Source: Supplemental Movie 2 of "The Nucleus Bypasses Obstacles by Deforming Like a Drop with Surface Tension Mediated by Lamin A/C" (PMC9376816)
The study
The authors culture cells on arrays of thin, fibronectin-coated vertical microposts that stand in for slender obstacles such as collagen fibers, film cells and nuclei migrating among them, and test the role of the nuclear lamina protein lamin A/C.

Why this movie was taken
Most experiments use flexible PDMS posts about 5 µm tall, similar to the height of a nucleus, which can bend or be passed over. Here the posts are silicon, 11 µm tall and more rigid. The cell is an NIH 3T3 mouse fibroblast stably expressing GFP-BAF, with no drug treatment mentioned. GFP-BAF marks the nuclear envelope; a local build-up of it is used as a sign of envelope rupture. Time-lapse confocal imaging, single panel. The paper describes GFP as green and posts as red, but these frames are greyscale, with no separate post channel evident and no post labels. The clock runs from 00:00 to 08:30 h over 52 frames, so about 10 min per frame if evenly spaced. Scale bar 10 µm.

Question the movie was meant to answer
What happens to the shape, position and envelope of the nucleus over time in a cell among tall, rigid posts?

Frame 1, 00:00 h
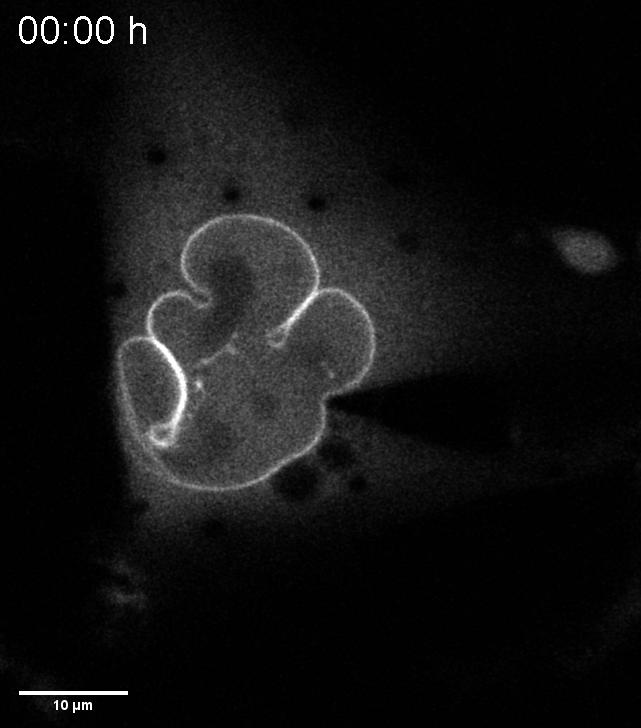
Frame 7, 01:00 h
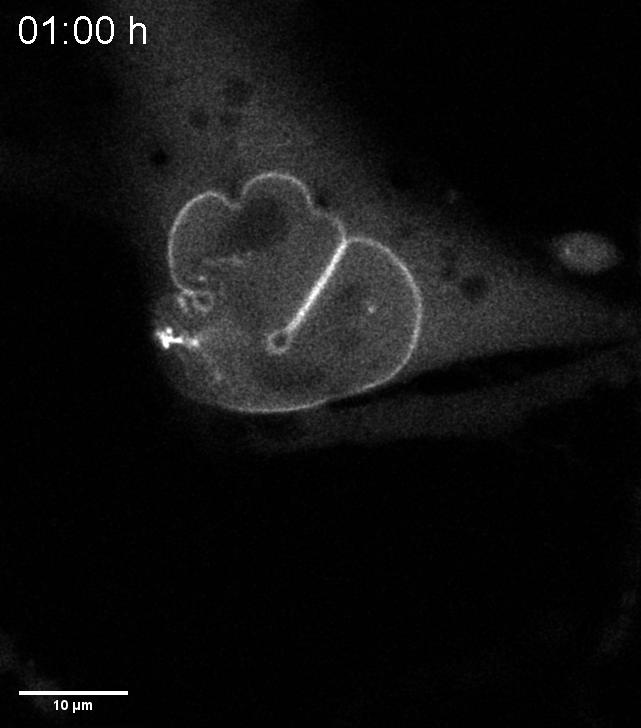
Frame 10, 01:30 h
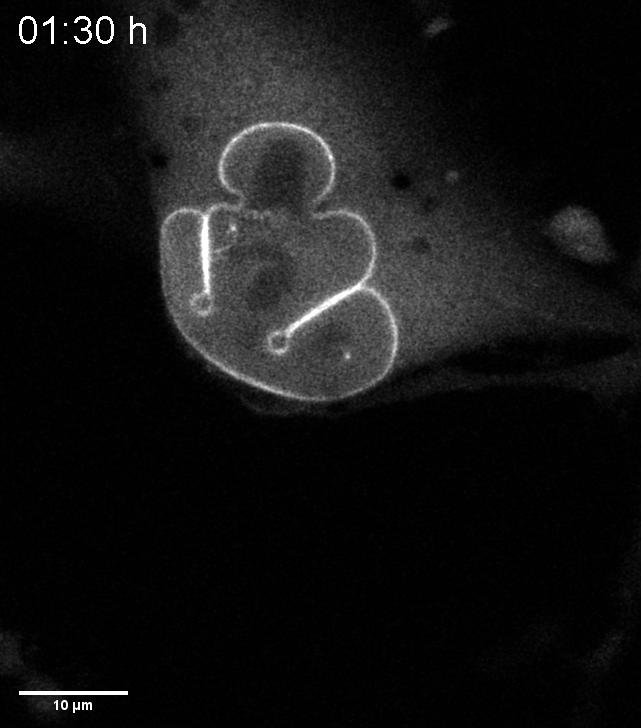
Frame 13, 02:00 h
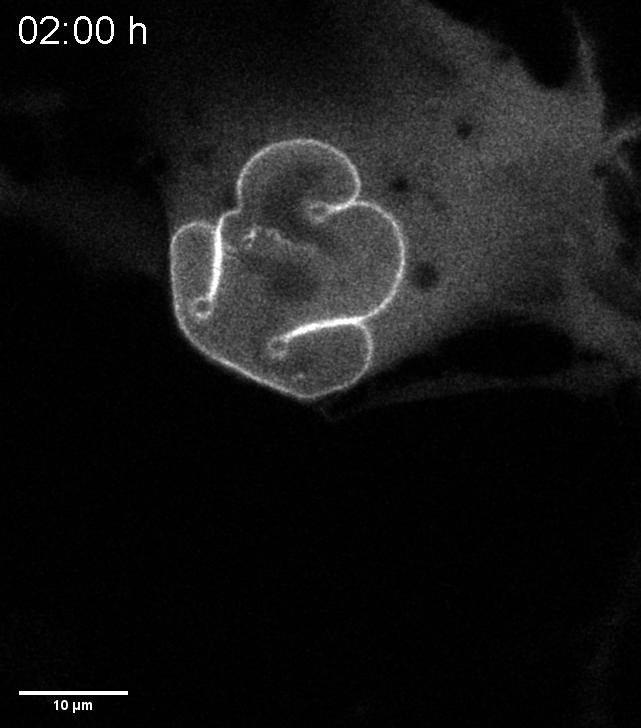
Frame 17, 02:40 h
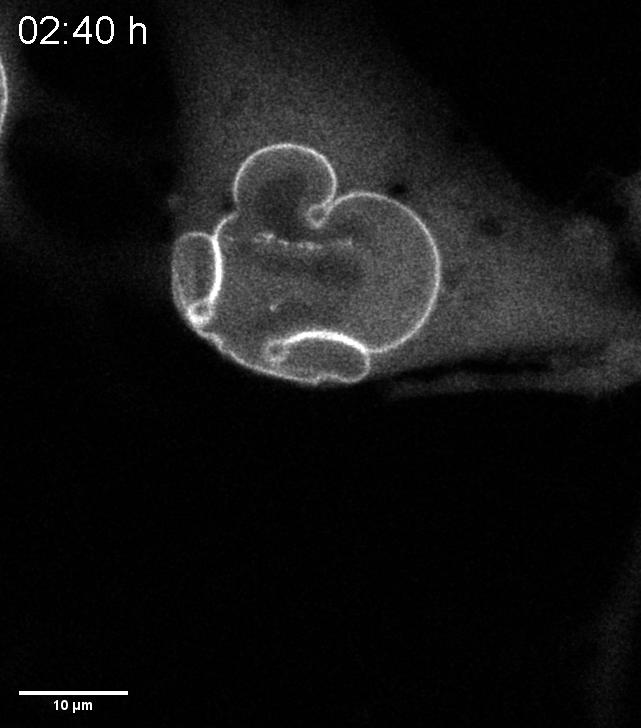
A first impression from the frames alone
A curved cleft may show which lobe is about to drain, like the shared film between two unequal bubbles. Seen: several clefts are clearly curved rather than straight, and the shrinking lobe repeatedly bulges into its larger or growing neighbour. Examples are the lower-left lobe at 00:00-00:40, the left and lower lobes at 02:10-03:00, the gap lobe at 04:20-04:30 and the left side lobe at 07:40. In each case the bulging lobe later empties or is lost. The cleft stays nearly straight at the central post at 00:00-01:20 and at the anchoring post at 07:00-07:30. Established: a tensed wall between two pressurised compartments bulges away from the higher pressure. Inference: if the apposed envelopes act as such a wall, their curvature reports a pressure difference between lobes of one nucleus. That would mean the interior does not equilibrate instantly through the neck and that pressure, not only external pull, drives drainage. Straight clefts beside some draining lobes (about 06:30-06:40) are partial exceptions, so the rule is tentative.

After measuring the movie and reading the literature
Curved nuclear folds do not reliably forecast drainage
In one nucleus wrapped around posts, folds beside several small lobes really do bow into their neighbours, but in three of five lobes much of the area was lost before any clear bowing, so the bow is not a dependable sign that a lobe is about to empty; its cause was not tested.

The main limits come first. This is one nucleus in one focal plane. Pressure, flow, 3D volume and lamin-null clefts were not testable, and the forecasting test came out against the reader's claim.

A fibroblast nucleus sliding among rigid posts folds around them, so pressed-together envelope separates it into lobes. The first reader noted curved folds bulging out of shrinking lobes and proposed that curvature shows a pressure difference and which lobe will drain.

The curvature is real. I traced five lobes over 49 lobe-frames. Four of five bow by more than 5% of fold length, out of the lobe that is later lost, and this survives jittering the hand-placed points. The central fold is straight early, as stated.

The forecast is not supported. In three of five lobes much area went before clear bowing: central-post lobe B lost 64%, left lobe C 42%, and H lost 51% without bowing. Bow does not correlate with the next area change (rho -0.24, shift p 0.16) or with changes further ahead. Some results favour the reader: gap lobe G was bowed while most of its area was still to be lost, lobe A was bowed from the start, 16 of 22 bowed frames preceded shrinkage (straight: 12 of 21), and a partial correlation of -0.41 given area remains.

My alternative, that bow follows small size, is also limited. The pooled correlation with area is -0.78, but within lobes it holds in two of five (B, C), and the sign that bow lags area loss weakens without lobe B. G was already bowed when large. I therefore claim it for B and C only. That external sliding past posts does the draining is inference.

Does the fold act as a pressurised film? In B at f10-20, fold curvature equals half the difference between tip and neighbour curvature (0.138 vs 0.145 per um), but the formula gives under half the observed value in A and changes with the stretch of wall fitted. A pressure difference is possible, not shown. The late gap fold is kinked by a second post.

Movie 1 shows one trailing lobe bowing weakly and then reversing; other movies did not test it.

In the source paper I opened Figures 1-6 and Figure S1. It explains constant lobe curvature by Laplace's law; Figure 2E shows curved folds, but I found no analysis of them. The nearest known physics is the bowed wall between C. elegans embryo cells, where pressure was tested. What is new is a small description of fold bowing inside one nucleus, with timing that argues against a forecast.

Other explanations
1. Pressure difference between lobes shown by the shared wall, driving drainage (reader). For: bow sign right in 4 of 4 bowed lobes; in B f10-20 cleft curvature matches (tip - neighbour curvature)/2, rho 0.93, means 0.138 vs 0.145 /um, n=10 frames of one lobe. Against: observed mean -0.22 vs predicted +0.07 in B f1-5 (3 frames, unreliable k, essentially straight); A 0.279 vs 0.122; whole-wall fit predicts 0.012 in B; film law tested in 2 of 5 lobes and fits one phase of one. No lead; C drained 0.18 ln units/frame before bowing, 0.02 after. Pressure difference exists: 0.2. It forecasts or drives drainage: 0.08.
2. Squeezing by the cell edge. For: A, C and late B walls lie about 1-3 um from it. Against: H is as close and straight; G is 10-11 um away and bowed. Contributor in A-C: 0.4; not exclusive.
3. Second post or fibre bundle pushing the cleft. For: gap cleft kinks over a second post f31-38 (Figure 1H); Figure S1B shows curved folds between posts. Against: no second post seen at the A, B or C bulge; actin was not imaged here. Late G 0.8; overall 0.15.
4. Single-plane effect: lobe and cleft tilt or move in z. Untested in this movie; 0.15 for changing the area-bow order.
5. Tracing artefact for the bow itself: under 0.05 (jitter).

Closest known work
PMC9376816 (source, opened): same movie; Laplace argument for outer lobe walls. Differs: does not treat the fold as a shared film.
PMC3254656 (opened at passages), nearest for the physics: the wall between two C. elegans cells bows with pressure difference, tested by cell fusion; it states that in double bubbles the wall bows from smaller to larger. Differs: two sealed cells, larger one at higher pressure.
PMC8730821 (opened at passages): moving cell boundaries shape a compliant nucleus; supports external drive; no cleft curvature in passages read.
PMC4148660 (abstract only): Laplace law in mitotic cells.
What is left as new: only the description that folds between lobes of one nucleus bow, in 4 of 5 lobes, with timing in B, C and H that does not forecast drainage. Searches in checks found no match.

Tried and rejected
Bow as forecast, lags -4 to +4, with a simulated r=0.6 link detectable 99.6% of the time assuming independent frames, so true power is lower. Film law: fits one phase of one lobe, depends on wall portion. Neck and edge distance as independent predictors. Size as a universal rule: holds within 2 of 5 lobes; lag claim weakens without B. Raw circle-fit curvature on straight clefts: unstable. First traces of A4 and C21 closed wrongly, fixed in a check.

